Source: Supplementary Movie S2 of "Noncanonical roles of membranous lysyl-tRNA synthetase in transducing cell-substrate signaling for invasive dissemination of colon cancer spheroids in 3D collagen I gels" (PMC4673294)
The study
The authors embed small spheroids of human colon cancer cells in 3D collagen I gels (2 mg/ml) and film them, to test what lysyl-tRNA synthetase (KRS) does in cell behaviour at the edge of a cell mass. KRS levels are left normal, raised, or lowered with stable shRNA.

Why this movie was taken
It belongs to a set comparing HCT116 spheroids with different KRS levels. This one should show clone shKRS 2-1, with KRS stably reduced. Images are greyscale with no fluorescent marker described; single panel. Filming began about 3 h after embedding. The printed clock runs from 00:00 to about 001:05:20, read as 1 day 5 h 20 min; the legend's "every minute for 30 min" does not fit this, so the frame interval is uncertain. Scale bar 40 µm.

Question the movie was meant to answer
How do the spheroids and the cells at their edges behave over about a day in collagen when KRS is reduced, and do cells change position relative to the spheroid?

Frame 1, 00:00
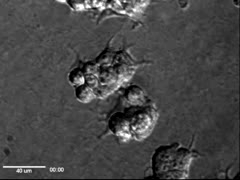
These small clumps of HCT116 colon cancer cells sit in a collagen I gel, and their fate depends on two competing grips. Cadherin junctions normally hold neighbouring epithelial cells together, while integrins let edge cells hold collagen, with actin driving protrusions and myosin pulling on them. A cell leaves when matrix traction and front-rear polarity overcome its cell-cell adhesion. KRS normally charges tRNA with lysine, but in other work it also reaches the plasma membrane, where it stabilises the 67-kDa laminin receptor and promotes migration. The knockdown asks whether edge cells with less KRS can still detach and invade.

About 3 h after embedding, the cells are already engaging the gel but remain cohesive. The central spheroid, roughly 65 µm long, extends several thin, tapering processes from one side, some 10–20 µm long, and its neighbours bear similar ones. These probably probe and pull on collagen fibres, so reduced KRS has not abolished protrusion. The opposite flank is smooth, and two rounded cells bulge from one end, still attached; they could be weakly spread, preparing to divide or dying, which a single frame cannot settle. No cell is clearly caught leaving a spheroid. Without labels, neither junctions nor KRS level can be read here.

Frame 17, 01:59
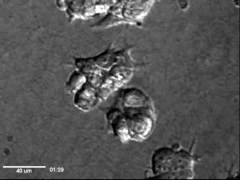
By 01:29 on the printed clock, the cells are reshaping and pulling against the gel while staying together. The central spheroid's process-bearing flank has drawn into a smooth inward curve between sharp corners, which is what an edge does when actomyosin tightens it between fixed adhesions, probably to collagen. The remaining processes keep nearly the same bases, so they look more like anchors than leading edges of cells moving out. Cell borders inside the spheroid stand out more clearly as its cells shift, though focus could contribute.

The two bulging cells stay round until about 00:59, then broaden and elongate while still attached. Death now seems less likely for them, and neither visibly divides.

The adjacent spheroid loses its longest process within the first hour, and its protruding round cell settles into a smoother common outline, suggesting compaction by cell-cell adhesion and cortical tension. No cell detaches, but without a control, this early cohesion cannot be attributed to reduced KRS.

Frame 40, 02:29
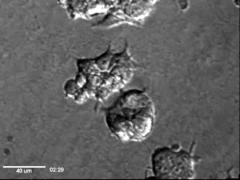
By 02:29 the central spheroid is still pulling on the gel, but its two bulging end cells have come apart in shape. Between 01:29 and 01:59 their broad outlines collapse into irregular lobes, and by 02:29 these have become a cluster of smaller rounded bodies, the largest about 14 µm, still attached. The speed, shrinkage and lobing fit violent cortical blebbing, probably apoptosis, in which actomyosin squeezes the cytoplasm into fragments. Division or non-lethal blebbing remains possible without a death marker. I therefore withdraw my earlier view that death had become less likely. This is not invasion, since nothing migrates away.

The opposite flank keeps its anchors: two processes stand out more sharply, with a scalloped edge drawn between them, consistent with sustained tension.

The adjacent spheroid compacts further. Its protruding side cells are absorbed into a nearly circular outline, as expected when cell-cell adhesion and shared cortical tension outweigh matrix pull. Only fine processes occupy the gap between the two spheroids, and they have not merged.

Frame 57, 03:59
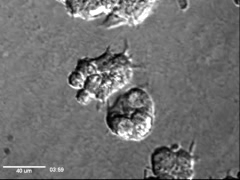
By 03:59 the central spheroid is losing some of its grip on the gel while its cells stay joined. The sharp corner beside the bulging end rounds up between 02:59 and 03:29, leaving only short spikes, and one of the two long anchors shortens. Probably some collagen adhesions let go and cortical tension pulled the freed edge in; the other anchor persists, so release is local.

The lobed cluster at that end resolves into two rounded bodies, each about 13–14 µm, attached separately and drawn slightly inward. They do not break up further, which weakens my earlier apoptosis reading: temporary blebbing followed by re-rounding fits as well, though dying cells can also stay round. Neither migrates away.

The adjacent spheroid withdraws its process from the gap and smooths that flank, while large cells stand out inside one shared outline, partly perhaps through focus. Cohesion still outweighs matrix pull, and the spheroids remain separate.

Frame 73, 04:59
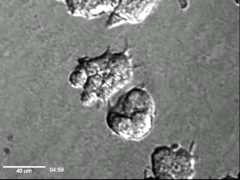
The central spheroid is now reclaiming its two loose end cells, which suggests that cell-cell adhesion is winning at that edge. By 04:29 the lower one has moved about 5 µm inward and exchanged its narrow attachment for a broad one. By 04:59 the other is slightly larger and pressed against its neighbours. Probably cadherin contacts are widening while cortical tension draws the cells in. Spreading contact without further fragmentation favours living cells that had blebbed or rounded, so my apoptosis reading weakens again, though neighbours can also pull in or engulf dying cells.

The remaining anchors keep their positions and the edge between them stays curved inward, so matrix grip persists without advance. The large neighbouring spheroid likewise holds one pointed process in place while the edge beside it draws back slightly.

The compact spheroid keeps its outline. The pale patches inside its cells fade, which could be organelle movement or focus. No cell leaves any spheroid, but low KRS cannot be credited without a control.

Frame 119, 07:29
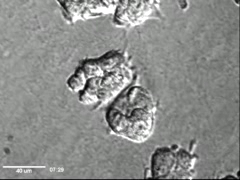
The spheroids are trading old grips on the gel for new ones, mostly after 06:29, and two of them are turning toward each other. The central spheroid releases one long-held anchor and its thin side process, and the edge they held curved inward now bulges outward, as expected when cortical tension is no longer opposed there. Its remaining anchor lies in line with a faint strand toward the large neighbour, perhaps a longer process or collagen pulled taut between them. That neighbour withdraws its pointed process and extends another elsewhere, so adhesion turns over rather than failing.

The compact spheroid fills in its indented flank, giving up its near-circular shape, and the two facing flanks straighten side by side. New processes appear at both ends of the narrow gap, but no fusion is evident.

The lower end cell re-rounds at 05:29, so I called its recapture too early; it then broadens against its neighbours by 07:29. Protrusion clearly continues despite the knockdown, yet no cell escapes.

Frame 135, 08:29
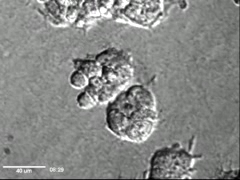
The spheroids keep swapping grips on the gel, and the central one's loose end cells round up once more without leaving. The strand toward the large neighbour is gone by 07:59, which favours a short-lived process over a lasting collagen bridge, though a relaxed or defocused fibre fits too. Meanwhile, the central spheroid pushes out a spiky corner beside its end cells, then partly withdraws it by 08:29.

The end cells stay broadly joined at 07:59, but by 08:29 the upper one is a sharp sphere about 16 µm wide and the lower bulges beyond a distinct border. Mitotic rounding is possible, but repeated rounding and spreading better suits living cells whose cortical tension fluctuates against weak spreading.

The compact spheroid regains its rounder outline and sends out a new process, about 10 µm long, near the gap. The gap narrows, perhaps to contact at one end, but separate outlines argue against fusion. The large neighbour's edge broadens into the gel as a group, so protrusion continues without visible single-cell escape.

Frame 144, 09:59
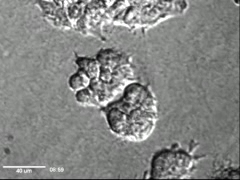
By 08:59 on the printed clock, the large neighbour is spreading into the gel as a group, and the two smaller spheroids are tightening their hold on each other. The neighbour's edge advances about 20 µm in 30 minutes, filling in along a process that was already reaching out, as if that process had served as a foothold for broader, actin-driven spreading. It also sends a new process, about 15 µm long, toward the central spheroid, stopping short of contact.

The compact spheroid retracts its process near the gap and grows a pointed corner that appears to meet the central spheroid at the gap's other end. Its facing flank bends inward between two bulging cells, consistent with tension between end attachments, while the distinct outlines still argue against fusion.

The end cells stay rounded. The lower one shifts about 5 µm toward its partner, with no visible cleavage, so mitosis remains unsupported. This is strong collective protrusion despite the knockdown, without visible single-cell escape.

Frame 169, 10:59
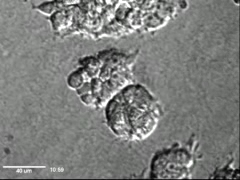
The large neighbour is advancing by a foothold-and-fill sequence. By 09:29 its edge has several processes reaching toward the central spheroid. By 10:29 a taut edge spans two of them around an open pocket, and by 10:59 cell bodies have filled it, leaving a continuous front about 10 µm beyond the former recess. Probably adhesions at the process tips hold while actomyosin tightens the edge between them and the cells spread behind it. A tapered cell also extends from the flank but stays joined, so the spheroid still advances as a group.

The central spheroid extends a process about 15 µm long by 09:59 and keeps it. A fine strand bridges toward the large neighbour at 10:29 but is gone by 10:59. The lower end cell flattens into the common outline by 10:29, while the upper stays round.

The compact spheroid fills its indented flank and loses its pointed corner by 09:59, so that tension was temporary. It later withdraws an outer process and rounds up, pressed close to the central spheroid without evident fusion.

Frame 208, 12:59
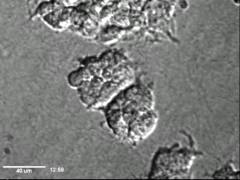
The large neighbour opens a new front by the same foothold-and-fill route, now from a different flank. Its edge stays fairly smooth until 11:59; by 12:29 angular processes project from it, and by 12:59 a thin, ridged sheet spreads behind a tapering process whose tip lies about 20 µm beyond the former edge. Probably actin-driven protrusion fills between integrin-held tips, and the cells stay joined.

The central and compact spheroids flatten against each other. Their facing flanks become one long, straight border by 12:59, as expected when two adhering masses have similar surface tension. Cadherin contacts may be forming, but the persistent border argues against mixing. The central spheroid extends a fine process at one end of this border by 11:59, lengthens it by 12:29, then mostly withdraws it.

A strand again links the central spheroid to the large neighbour at 11:29 but does not last. The upper end cell stays rounded and attached. No cell escapes, so protrusion still does not translate into dissemination.

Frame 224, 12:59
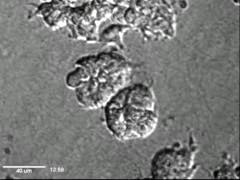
By 13:59 on the printed clock, the large neighbour is giving up part of its new front while reaching toward the central spheroid. At 13:29 its far flank is drawn into curved edges between pointed processes. By 13:59 those points have withdrawn, leaving a blunt edge, and the thin sheet has pulled back about 10 µm into an open arch. Probably the tip adhesions failed under actomyosin tension before cells filled in behind them, so footholds do not always become advances. Beside the arch, a cell extends a process about 15 µm long that nearly meets a new rounded bulge on the central spheroid; stable contact is not clear.

The compact spheroid rounds up, loses its outer spikes and shows sharper cell borders, while its junction with the central spheroid shortens as one end opens. Their flattening was therefore partly reversible, probably because cortical tension outweighs a weak adhesion. The upper end cell elongates into the central spheroid and stays attached; no cell escapes.

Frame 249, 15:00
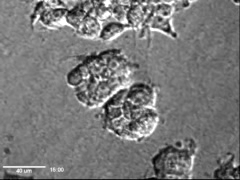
By 16:00 on the printed clock, the large neighbour is losing ground where it is not pinned, and its reach toward the central spheroid has failed. By 14:29 its process and the opposing bulge have both withdrawn, so no stable junction formed. The cell behind that process then flattens along the front, under a taut edge. At the far corner, between 15:00 and 15:29, the blunt edge is drawn into inward curves around a tip that stays nearly in place. Probably adhesions there resist actomyosin tension while the edges beside it slide back. Fine processes still probe the gap.

The central spheroid grows a thin process about 15 µm long from the shoulder above its end cell. That cell's notch becomes shallower as it settles more broadly against its neighbours.

The compact spheroid flattens against the central one again while its outer flank indents between bulging cells, so their contact strengthens and weakens repeatedly. Sharper internal borders could reflect cell rearrangement or focus. No cell visibly escapes.

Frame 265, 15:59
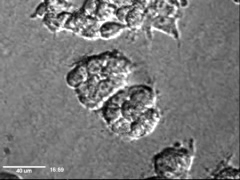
By 16:59 on the printed clock, the spheroids are turning over their holds on the gel rather than moving out. The central spheroid's thin shoulder process lasts less than an hour: by 16:29 it has become a short, ragged lobe, and by 16:59 that lobe lies nearly flat along the edge. Its adhesion to collagen probably did not mature enough to bear load. The end cell broadens, then rounds again, still attached, as it has repeatedly done.

The large neighbour's two corners behave differently. The far corner, whose edges were drawn inward around a fixed tip, keeps that tip within about 2 µm of its place, and by 16:59 extends a fine process about 10 µm farther, probably testing new collagen. At the opposite corner, another process still braces a taut recess at 16:29; by 16:59 it has pulled back about 10 µm and the recess has partly filled, as if its adhesion let go. One grip therefore holds under tension while another on the same mass yields.

The compact spheroid becomes briefly angular beside the shared border, then rounds up, and its cells stand out as bulging units, consistent with cortical tension, though focus may contribute. No cell visibly escapes.

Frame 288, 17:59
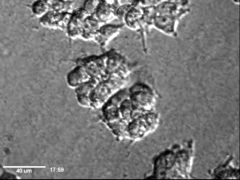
By 17:59 on the printed clock, the large neighbour is reaching for the central spheroid again, so the failed reach I described earlier was only one attempt. At 16:59 the cell lying flat along its front made a smooth bulge. By 17:29 that cell has a straight, taut edge running toward the central spheroid, which raises a short process opposite it. By 17:59 the point has filled into a wedge whose tip appears to meet the central spheroid. Actin-driven extension and actomyosin tension probably shape it; whether cadherin junctions form there cannot be seen.

After 17:29, a nearby round cell extends a straight process about 25 µm long. Meanwhile, the pointed corner cell withdraws its fine extension and another process appears on the adjacent flank, so grip is redistributed.

The central spheroid's lower cells bulge apart at deepening clefts, as if cortical tension locally outweighs adhesion, yet they remain attached. The compact spheroid sends a fine process from its outer flank. No cell visibly escapes.

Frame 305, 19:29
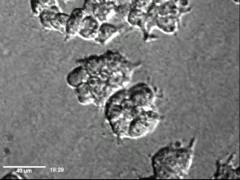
By 19:29, the large neighbour's second reach for the central spheroid has failed too. At 18:59 the wedge cell blunts into a rounder, ragged edge, with only a faint strand beside it in the gap. By 19:29 it has drawn its straight edge tight again and regained a pointed tip, but that tip ends about 10 µm short. The apparent contact therefore probably never matured into a load-bearing junction, although the cell keeps probing.

Farther along that front, the long process starts another foothold-and-fill cycle that stalls. Its base thickens by 18:29, and at 18:59 a straight, taut edge runs from it to the corner cell across an open pocket. By 19:29 that edge is lost, the process has shortened by about 10 µm and the corner cell has rounded. Actomyosin tension probably outpulled the adhesions before cells filled the pocket.

The central spheroid's lower clefts grow shallower by 18:29, so that loosening was reversible. One of its side processes persists. The compact spheroid sends out spikes and a pointed corner by 18:59, then rounds up again, its border with the central spheroid still distinct. Protrusion remains vigorous, but no cell visibly escapes.

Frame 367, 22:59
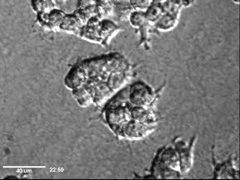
By 22:59, the spheroids have gone on probing hard without turning any reach into an advance. The main new attempt comes from the compact spheroid. It grows angular by 20:29, and at 21:29 a tapered wedge, about 15 µm beyond its edge, points at the lower neighbour between nearly straight flanks, as if actomyosin pulled on a tip held by collagen. The wedge is gone by 21:59; a thinner extension follows the same line at 22:29 and is lost by 22:59. The spheroid then flattens along the central one, and their straight border reaches about 35 µm, so adhesion regains ground while the masses stay distinct.

The large neighbour revives its stalled foothold without making a multicellular front. Its process lengthens to roughly 30 µm by 20:29, shortens, then returns by 22:29 as a thicker stalk, about 20 µm long with a forked tip at 22:59, probably actin-driven branching. A pointed corner on the adjacent flank appears at 20:29 and is lost by 20:59. The wedge cell stays joined, its edge curved inward between two tips.

The central spheroid's upper end cell merges into a smoother outline, favouring a living, cohesive cell. No cell visibly escapes.

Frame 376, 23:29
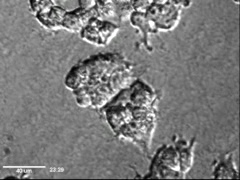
By 23:29 the compact spheroid has rebuilt the wedge it lost at 21:59, again reaching toward the spheroid below it. A tapered point extends roughly 15–20 µm from its outer flank, with nearly straight edges converging on a fine tip close to that neighbour. It matches the earlier wedge in size and ends within a few µm of the same spot, where a thin extension also pointed at 22:29. Such a return is unlikely to be random probing; perhaps the first pull left aligned or tensed collagen, or the same edge cell stayed polarised toward the neighbour. Straight edges fit actomyosin tension pulling against a tip held by collagen adhesions, with cytoplasm filling in behind. Contact at the tip is not clear. The long side process shortens, so grip shifts to this axis.

The central spheroid's smooth outer edge turns knobbly, probably small blebs or short protrusions, while a faint thin extension appears near the upper end of the shared border, which remains distinct.

In the large neighbour, the wedge cell fills its inward-curved edge and blunts one tip, and the forked stalk thins. No cell visibly escapes.

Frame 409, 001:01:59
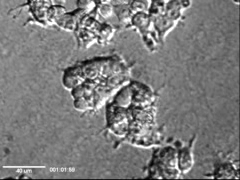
By 01:59 on day 2, the compact spheroid has swept its protrusion across the gel rather than moving out along it. Its wedge seems to reach the lower neighbour at 23:59 with taut flanks, but by 00:29 a thin sheet has swung to a new tip pointing away, with a straight edge roughly 35 µm long between its corners. The sheet shrinks by 00:59 and blunts by 01:30, probably because tip adhesions yielded to actomyosin tension. By 01:59 a broad base has spread again, between a new process and the lower neighbour; contact looks likely, but a stable junction is not shown.

The large neighbour's stalk becomes a broad wedge by 01:30, then two prongs around a pocket, so this foothold did fill for a time. Its wedge cell also sends points toward the central spheroid, and fine processes sprout from its far end.

The central spheroid's knobbly edge flattens, favouring transient surface activity. Its upper end cell, which had merged into a smooth outline, bulges out again beside a notch by 00:59, so its recapture was once more temporary. The border with the compact spheroid shortens from the lower end. No cell visibly escapes.

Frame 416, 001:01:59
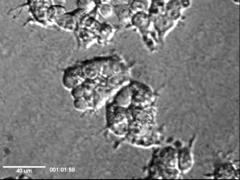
The spheroids show no change, and the printed clock stays at 01:59 on day 2, so this is the same recorded moment repeated and no biological time has passed. The stillness therefore does not mean that the cells have stopped protruding or that their adhesions have matured.

The compact spheroid's broad base still lies against the lower neighbour, and the large neighbour's two prongs still flank their pocket. Whether that contact becomes a load-bearing cell-cell junction, and whether the pocket fills or its tip adhesions give way, can only be judged at a later time point. Every cell that can be followed is still attached to its spheroid.

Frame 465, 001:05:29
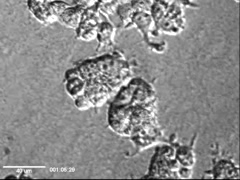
By 05:29 on day 2, all three spheroids are still probing the gel, but their cells stay tethered. The compact spheroid's broad base narrows to a wedge and has drawn clear of the lower neighbour by 02:59, so that likely contact did not hold. Its hooked tip stays nearly in place, and by 04:30 a new sheet spans from it toward the neighbour. The sheet's taut, inward-curved edge lasts through 05:29, as if actomyosin pulls between collagen adhesions and perhaps a new cell-cell contact.

The large neighbour withdraws one prong, while the other thins into a stalk with a swollen, bent tip. Cytoplasm probably moved into the tip, yet the neck keeps it attached. The wedge cell grows two legs by 03:59 that nearly meet the central spheroid, its third such reach.

At the central spheroid's end, a round body about 15 µm wide appears within the end cell's contour by 02:59, under a crescent-shaped cap, and is sharply rimmed by 04:59. Two and a half hours of rounding is long for an ordinary mitosis; a dying cell, a weakly attached one, or a cell engulfed by its neighbour, as in entosis of other epithelial cells (PMC5505699), fits better. Over about a day, protrusion never becomes visible escape, fitting retained cohesion, though only a control could tie this to low KRS.

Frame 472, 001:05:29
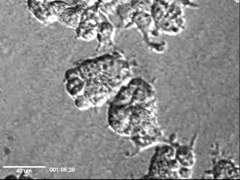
The spheroids show no change, and the printed clock stays at 05:29 on day 2, so this is the last recorded moment held on screen and no biological time has passed. The stillness does not mean that protrusion has stopped or that any contact has matured.

The record therefore ends with several contests undecided. The compact spheroid's sheet still spans toward the lower neighbour under a taut edge, the large neighbour's stalk is still tethered by its neck, and the wedge cell's two legs still nearly meet the central spheroid. Earlier reaches of this kind mostly failed, so these would probably have been temporary too, but the movie cannot show it. The sharply bordered round body at the central spheroid's end also stays unexplained, since death, engulfment, weak adhesion and a prolonged division would be told apart only by what it did next. Every cell that can be followed is still attached.

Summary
HCT116 cells in collagen are held between two grips. Cell-cell adhesion and cortical tension keep each spheroid together, while edge cells extend actin-driven processes, probably holding collagen through integrins and pulling with actomyosin. At 00:00 the edges already bear processes. By 07:29 the compact spheroid has absorbed its protruding cells, and old anchors have been exchanged for new ones. From 08:29 the large neighbour advances by foothold-and-fill: process tips hold, a taut edge spans them, and joined cells fill in behind. By 13:59 part of this front has retreated into an arch, and repeated reaches toward the central spheroid fail. The central and compact spheroids flatten together, loosen and flatten again, with a straight border at 22:59. The compact spheroid sends a wedge toward the lower neighbour at 21:29, loses it, rebuilds it at the same spot by 23:29, then sweeps it into a sheet. At 05:29 on day 2 a taut sheet again spans toward that neighbour. Protrusion stays vigorous, yet every cell that can be followed remains attached.

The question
The movie answers this partly. In this presumed shKRS clone, edge cells protrude, round up and change position locally, but no cell visibly leaves a spheroid. The central spheroid keeps nearly the same place from 00:00 to 05:29 on day 2; its loose end cell merges into the outline by 22:59 but bulges again by 00:59. The large neighbour's front lies about 20 µm farther out by 13:59, but its cells stay joined; at the end even its long stalk is tethered. In the companion movie that is probably the parental line, a large spheroid about 130 µm wide sheds a pair of cells by about 00:30 on day 2 and others later, and the presumed KRS-high spheroid scatters many cells; the presumed sister knockdown elongates as one piece. This fits low KRS permitting protrusion but not dissemination. Size is a confounder, however: a smaller cluster in the parental movie, about 85 µm wide, protrudes for two days without visibly losing a cell, and the spheroid measured here is only about 60 µm long. File identities are inferred, cropped regions are unseen, and no KRS readout is shown, so the cause is not settled.

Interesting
1. Footholds often fail, and some are rebuilt. Edges spanning process tips fill (10:59) or collapse (13:59, 19:29), perhaps because adhesions mature too slowly to bear tension, yet the compact spheroid returns to the same spot (21:29, 23:29), perhaps along collagen it had already pulled. I am confident of the pattern, not the cause. Paxillin imaging, collagen-displacement mapping and mild myosin inhibition would test it; size-matched controls would show whether failure depends on KRS.

2. Touching spheroids do not visibly mix. The central and compact masses flatten repeatedly, yet keep a distinct border for about a day (22:59, end). Trapped collagen, deposited laminin or weak cadherin contacts could separate them. I am moderately sure they stay distinct, since overlap in depth could mislead. Staining E-cadherin, laminin and collagen in confocal sections, with differently labelled spheroids, would test this.

3. An end cell looked apoptotic at 02:29, then repeatedly rounded, spread and rejoined; from 02:59 on day 2 a round body about 15 µm wide sits there under a crescent-shaped cap. Reversible blebbing or weak adhesion seems likelier than death early on, while death or engulfment is plausible at the end, but identity across frames is uncertain. Nuclear, caspase and membrane reporters at one-minute intervals would separate survival, division and engulfment.

